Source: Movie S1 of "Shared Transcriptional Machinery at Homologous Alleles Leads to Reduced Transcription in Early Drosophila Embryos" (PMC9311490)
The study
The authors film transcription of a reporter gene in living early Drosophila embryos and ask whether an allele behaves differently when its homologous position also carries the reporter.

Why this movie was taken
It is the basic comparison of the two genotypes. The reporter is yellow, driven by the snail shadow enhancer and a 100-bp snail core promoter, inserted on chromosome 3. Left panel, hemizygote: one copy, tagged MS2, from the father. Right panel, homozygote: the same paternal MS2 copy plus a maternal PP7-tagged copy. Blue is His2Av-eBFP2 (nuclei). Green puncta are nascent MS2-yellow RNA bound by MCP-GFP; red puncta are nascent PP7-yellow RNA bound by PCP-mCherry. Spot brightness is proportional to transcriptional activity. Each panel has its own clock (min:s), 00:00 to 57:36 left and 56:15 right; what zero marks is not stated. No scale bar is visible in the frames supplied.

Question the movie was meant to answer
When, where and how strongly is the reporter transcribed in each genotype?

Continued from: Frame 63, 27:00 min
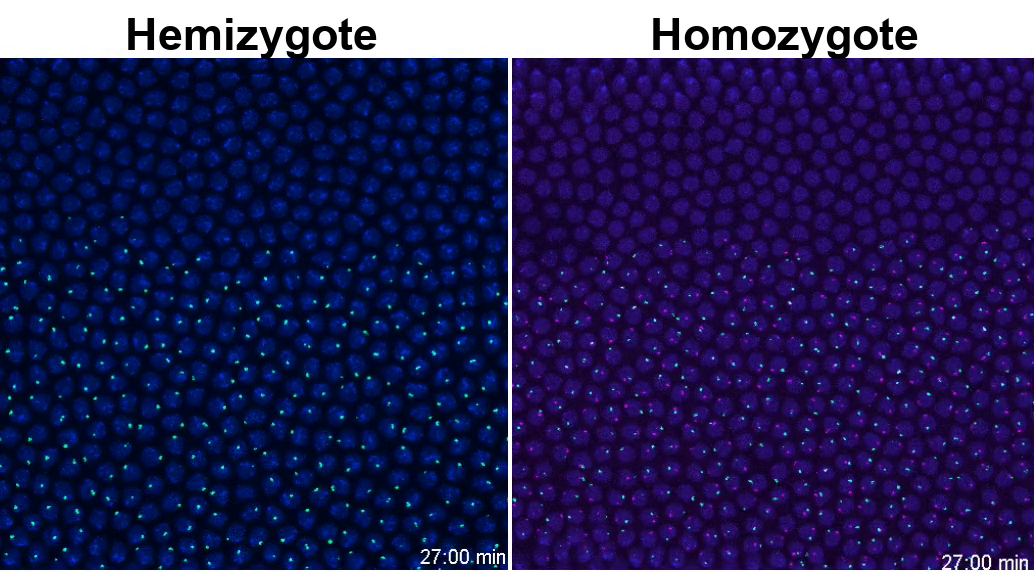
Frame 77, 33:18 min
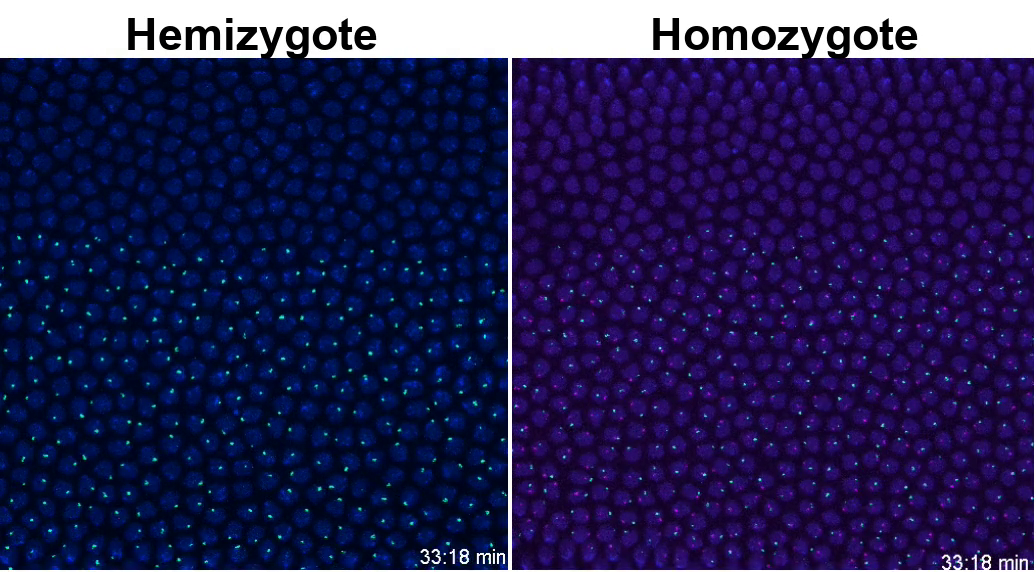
Transcription continues across the snail domain, and its border is becoming more even. In the hemizygote, the two outlying MS2 puncta come and go and are gone by 33:18, while nuclei just inside the margin that were silent or weak now carry clear puncta. This fits marginal nuclei resolving toward on or off around a fixed activator threshold, although intermittent firing could look the same in single frames. The domain edge has moved outward by well under one nuclear row.

Both embryos keep almost all their active nuclei, but MS2 puncta dim gradually and by a similar proportion, about 15-20%, so the hemizygote's brightness advantage stays near 1.6-fold. Homozygote PP7 puncta also weaken. A slow, parallel decline in both genotypes suggests a shared cause, such as less initiation per gene or bleaching, instead of a new effect of the second allele.

Along the homozygote's edge far from the domain, nuclei now look more elongated. There the embryo probably curves away and shows them obliquely, which would fit the apical-basal lengthening known in cycle 14 during cellularization; no membranes are labelled here.

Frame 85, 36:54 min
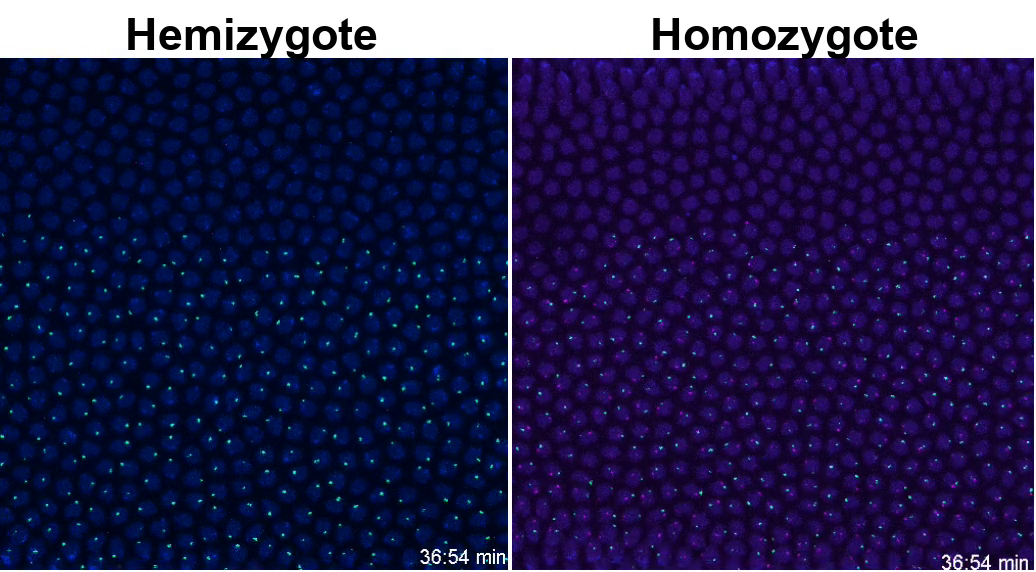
Reporter transcription continues across the snail domain while the signal per allele slowly weakens. Active-nucleus numbers barely change, but MS2 puncta dim by a further 10-20% in both embryos, leaving the hemizygote about 1.5 times brighter. The decline is domain-wide, which could mean fewer polymerases per gene. In other work, accumulating Snail protein partly represses snail during cycle 14, acting largely through this distal (shadow) enhancer [PMC12402238], so feedback on the reporter is a plausible cause. His2Av dims too, so bleaching or a focus change may contribute.

The border remains broadly fixed while single nuclei there change state. A hemizygote nucleus just beyond it gains an MS2 punctum, clear from about 34:39, and keeps it, while a neighbour shows only weak, flickering ones. In the homozygote, a marginal nucleus shows PP7 from about 34:39 onward with no clear MS2. Such one-allele activity lasting over two minutes supports independent firing of homologues near the activator threshold, rather than a nucleus-wide switch. It does not exclude competition where both alleles are active.

Homozygote nuclei at the far edge remain elongated, and no nucleus re-enters mitosis, consistent with prolonged cycle 14 interphase.

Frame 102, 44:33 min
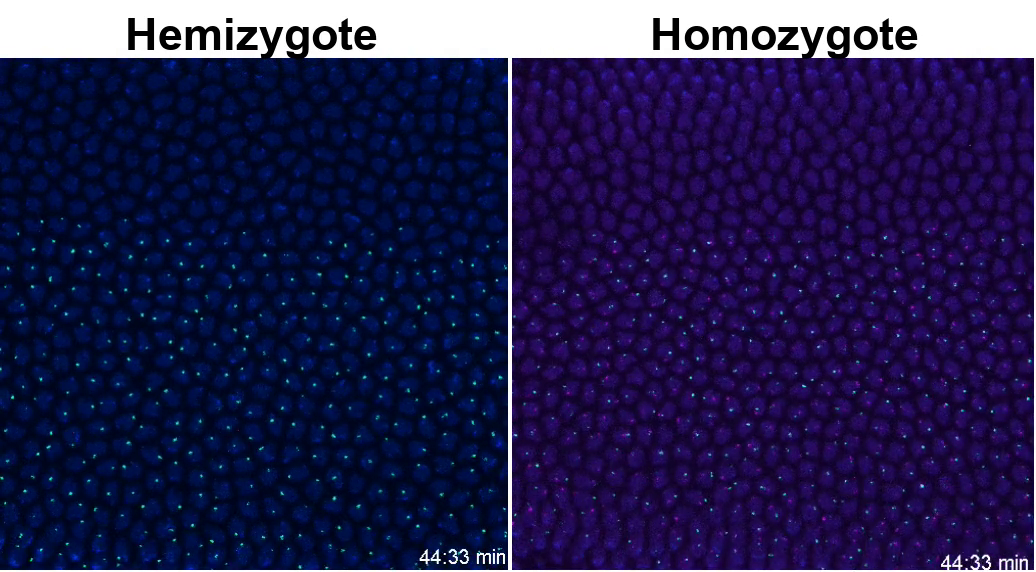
Snail-domain nuclei keep transcribing while their shape changes late in this long interphase. In both embryos, nuclei that were nearly round at 36:54 become elongated, angular and often indented by 44:33: their length-to-width ratio rises from about 1.2 to 1.35, with little change in area. Non-transcribing nuclei change as well, so it is not linked to reporter activity. In other work, cycle 14 nuclei lengthen and their envelopes wrinkle as lamina proteins such as Kugelkern accumulate; that probably contributes here, though the section may also cut them at a different depth. The homozygote's zone of elongated profiles reaches farther in from the edge opposite the domain, fitting longer nuclei seen obliquely.

Most hemizygote MS2 puncta persist at almost unchanged brightness, and several weak ones in the outermost row become clearer, so its decline has nearly paused. The homozygote still transcribes both alleles, mostly at separate sites, but its MS2 and PP7 puncta keep fading and a few drop below detection. The MS2 brightness difference is therefore about 1.65-fold, with the same display caveat. The border shifts by no more than half a nuclear row.

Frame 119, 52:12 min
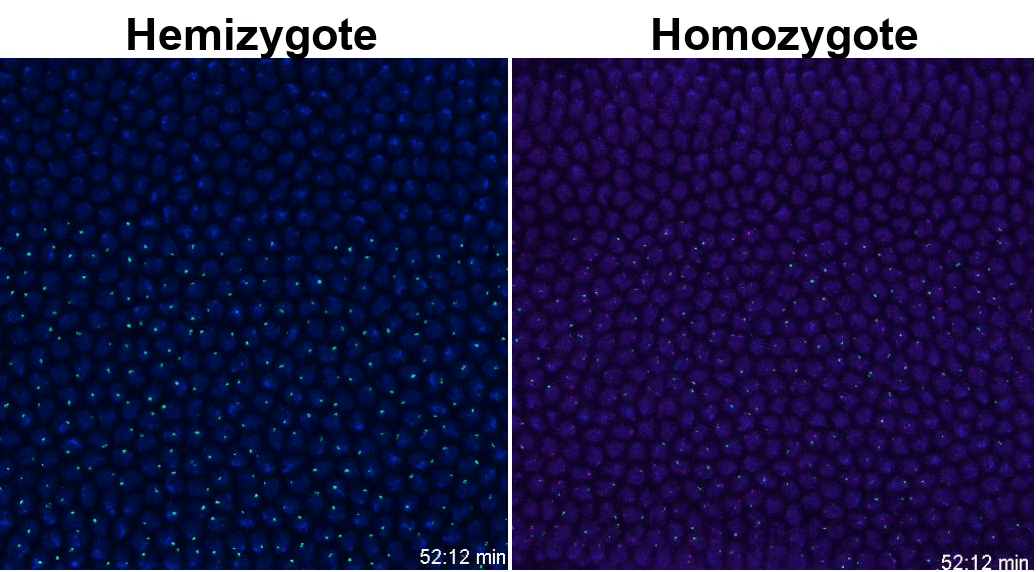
Snail-domain transcription is now waning by nuclei dropping out as well as by dimming, most clearly in the homozygote. Its detectable MS2 puncta fall by almost half between 44:33 and 52:12 and its PP7 puncta by more than half, across the whole domain, so many nuclei show only one small punctum or none. The hemizygote loses little more than a tenth of its MS2 puncta, leaving gaps, but those remaining are still distinct. Lower initiation, with polymerases running off unreplaced, probably contributes; in other work Snail protein partly represses snail through this enhancer [PMC12402238]. Both embryos should share that repression, so the faster homozygote loss fits output that was already lower per allele, without proving competition. Bleaching or depth could also push its weaker puncta below detection first. Both borders hold, so the domain is not visibly shrinking from its edge.

Nuclei in both embryos stay angular and indented, which supports lasting late-interphase remodelling of the nuclear envelope. Bright His2Av foci return in the hemizygote, including in non-transcribing nuclei, perhaps because the section now lies nearer apical chromocentres. No ventral furrow is visible yet.

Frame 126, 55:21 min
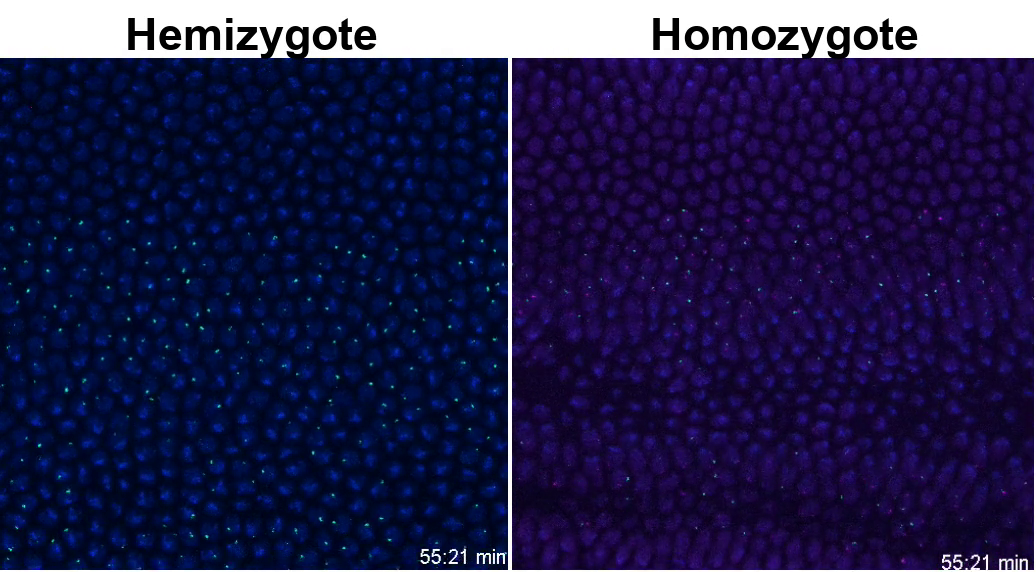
The homozygote's snail domain is beginning to fold inward, most likely the start of ventral furrow formation. From about 53:06 nuclei mid-domain shrink to small profiles with bright His2Av foci, and from 54:00 they fade, leaving a dark strip that opens at one end by 54:54 and deepens by 55:21. Nuclei beside it become stretched toward it. A second, narrower dark strip lies nearer the lateral edge of the field and may be a dip at the domain's far side. In other work, apical actomyosin constriction bends this tissue inward, and cells first lengthen apical-basally [PMC9081377], with nuclei sinking basally; the small, bright profiles are probably nuclear tops rich in apical chromocentres as nuclei leave the section.

MS2 and PP7 puncta vanish almost completely from the mid-domain strip but persist in rows on both sides, including around the second strip, so much of this loss is movement out of view, not silencing. The faster homozygote decline at 52:12 may therefore partly reflect early sinking, although that earlier loss was spread over the whole domain.

The hemizygote has no furrow yet, but nuclei in the middle of its domain are smaller with brighter foci, and MS2 puncta there have fallen to about a third of their number at 52:12, perhaps an earlier stage of the same process.

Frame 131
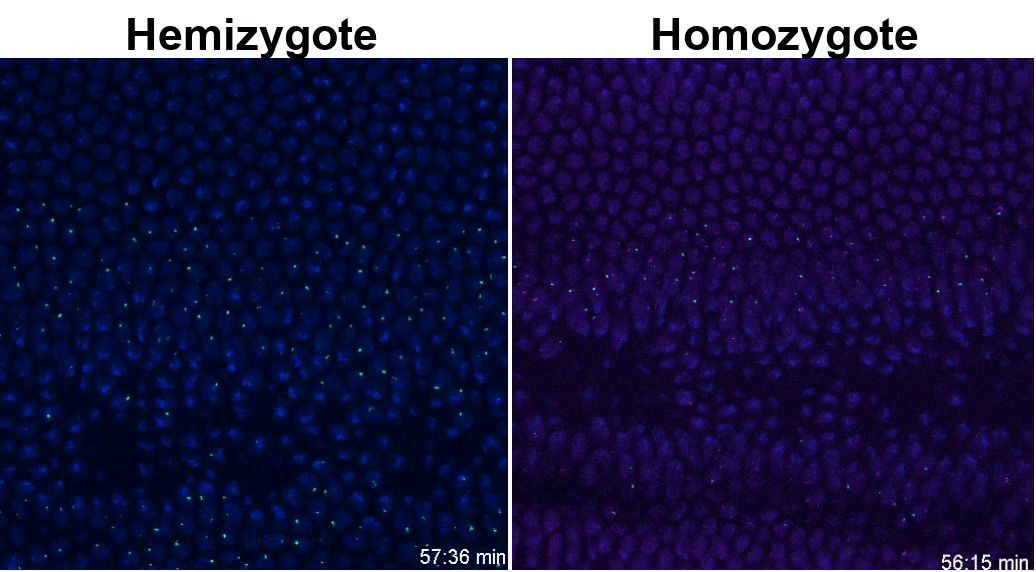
The hemizygote's snail domain now begins to fold too, supporting the earlier guess that its small, bright-focused nuclei were a stage before furrowing. Mid-domain nuclei thin out from about 56:42, and by 57:36 separate dark gaps have opened along the same band. The patchy start fits neighbouring cells constricting unevenly, as known in other work [PMC8284804], with their nuclei probably sinking out of the section. MS2 puncta almost disappear from this band but persist on both sides of it, so the local loss again need not mean silencing.

The homozygote's main strip widens until its clock stops at 56:15, leaving islands of small nuclei between stretched neighbours; its unchanged image afterwards is a held frame. Its strip opened between two and three minutes before the hemizygote's, but one embryo each cannot link that to genotype.

MS2, and PP7 in the homozygote, remain active near the still-fixed border, so transcription outlasts the onset of folding. Tissue movement now makes late comparisons of output between genotypes unreliable.

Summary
The snail shadow enhancer drives yellow in a ventral domain, probably where activators such as Dorsal are sufficient; MS2 and PP7 puncta report polymerases on each allele. Both embryos start in metaphase (00:00), cross anaphase as a wave (00:27-01:48) and rebuild interphase nuclei from about 02:42. The long interphase that follows, ending in folding, supports cycle 14. Transcription returns only after chromatin decondenses: the first weak MS2 puncta appear at 04:57 in the homozygote and clear ones at 05:51 in the hemizygote. Nuclei then join at different times within a border that shifts by only about a nuclear row, and recruitment is nearly complete by about 16:00. The hemizygote's puncta brighten until about 21:00, while the homozygote's peak near 13:30. After a plateau to 26:33 both dim slowly, and puncta drop out by 52:12, most clearly in the homozygote. Ventral folding probably begins at about 54:00 in the homozygote and 56:42 in the hemizygote, carrying nuclei out of view while transcription persists near the border.

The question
The movie answers when and where clearly, but how strongly only partly. The homozygote starts about two frames earlier, much of which its earlier anaphase could explain, and both use a similar domain (20:42, 36:54), so a second reporter copy does not visibly change the spatial pattern. Detectable MS2 puncta start about equally bright near 08:00; the hemizygote's are about 1.25 times brighter at 13:03, 1.7 times at 20:42 and still 1.5-1.65 times at 36:54 and 44:33. A gap that grows this way is hard to explain by fixed display scaling alone. It suggests lower output per allele when both homologues are active, as expected if they compete for shared factors, but does not show the mechanism. The later decline occurs in both genotypes and may include repression by Snail protein, known from other work to act through this enhancer [PMC12402238]. One embryo each, unknown display scaling, bleaching and depth prevent a firm comparison; folding makes the last minutes unreliable.

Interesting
First, MS2 and PP7 puncta mostly stay apart: only about 15-27% overlap in nuclei showing both (13:03-36:54). If the output difference is real, it may not need stable pairing; shared activator hubs or limiting factors could act at a distance. I am confident of the separation, not the cause. Measure MS2 output against 3D allele distance, and replace the homologous reporter with an enhancer-only or promoter-only copy.

Second, marginal nuclei flicker, and one shows PP7 without clear MS2 for over two minutes from 34:39. Each allele may fire by chance near an activator threshold. Confidence is moderate, since weak MS2 could be missed. Test by swapping the tags, tracking both alleles and imaging Dorsal concentration in the same nuclei.

Third, a small group of hemizygote nuclei divides badly: one has scattered chromosomes from 00:00, never gives two clean daughters (02:15-03:09), and the group shrinks from view by 13:03, leaving a small remnant. This suggests removal of damaged nuclei into the yolk. The faulty division is fairly clear, the sinking inferred. Deep z-stacks with centrosome markers, and embryos lacking Chk2, would test it.

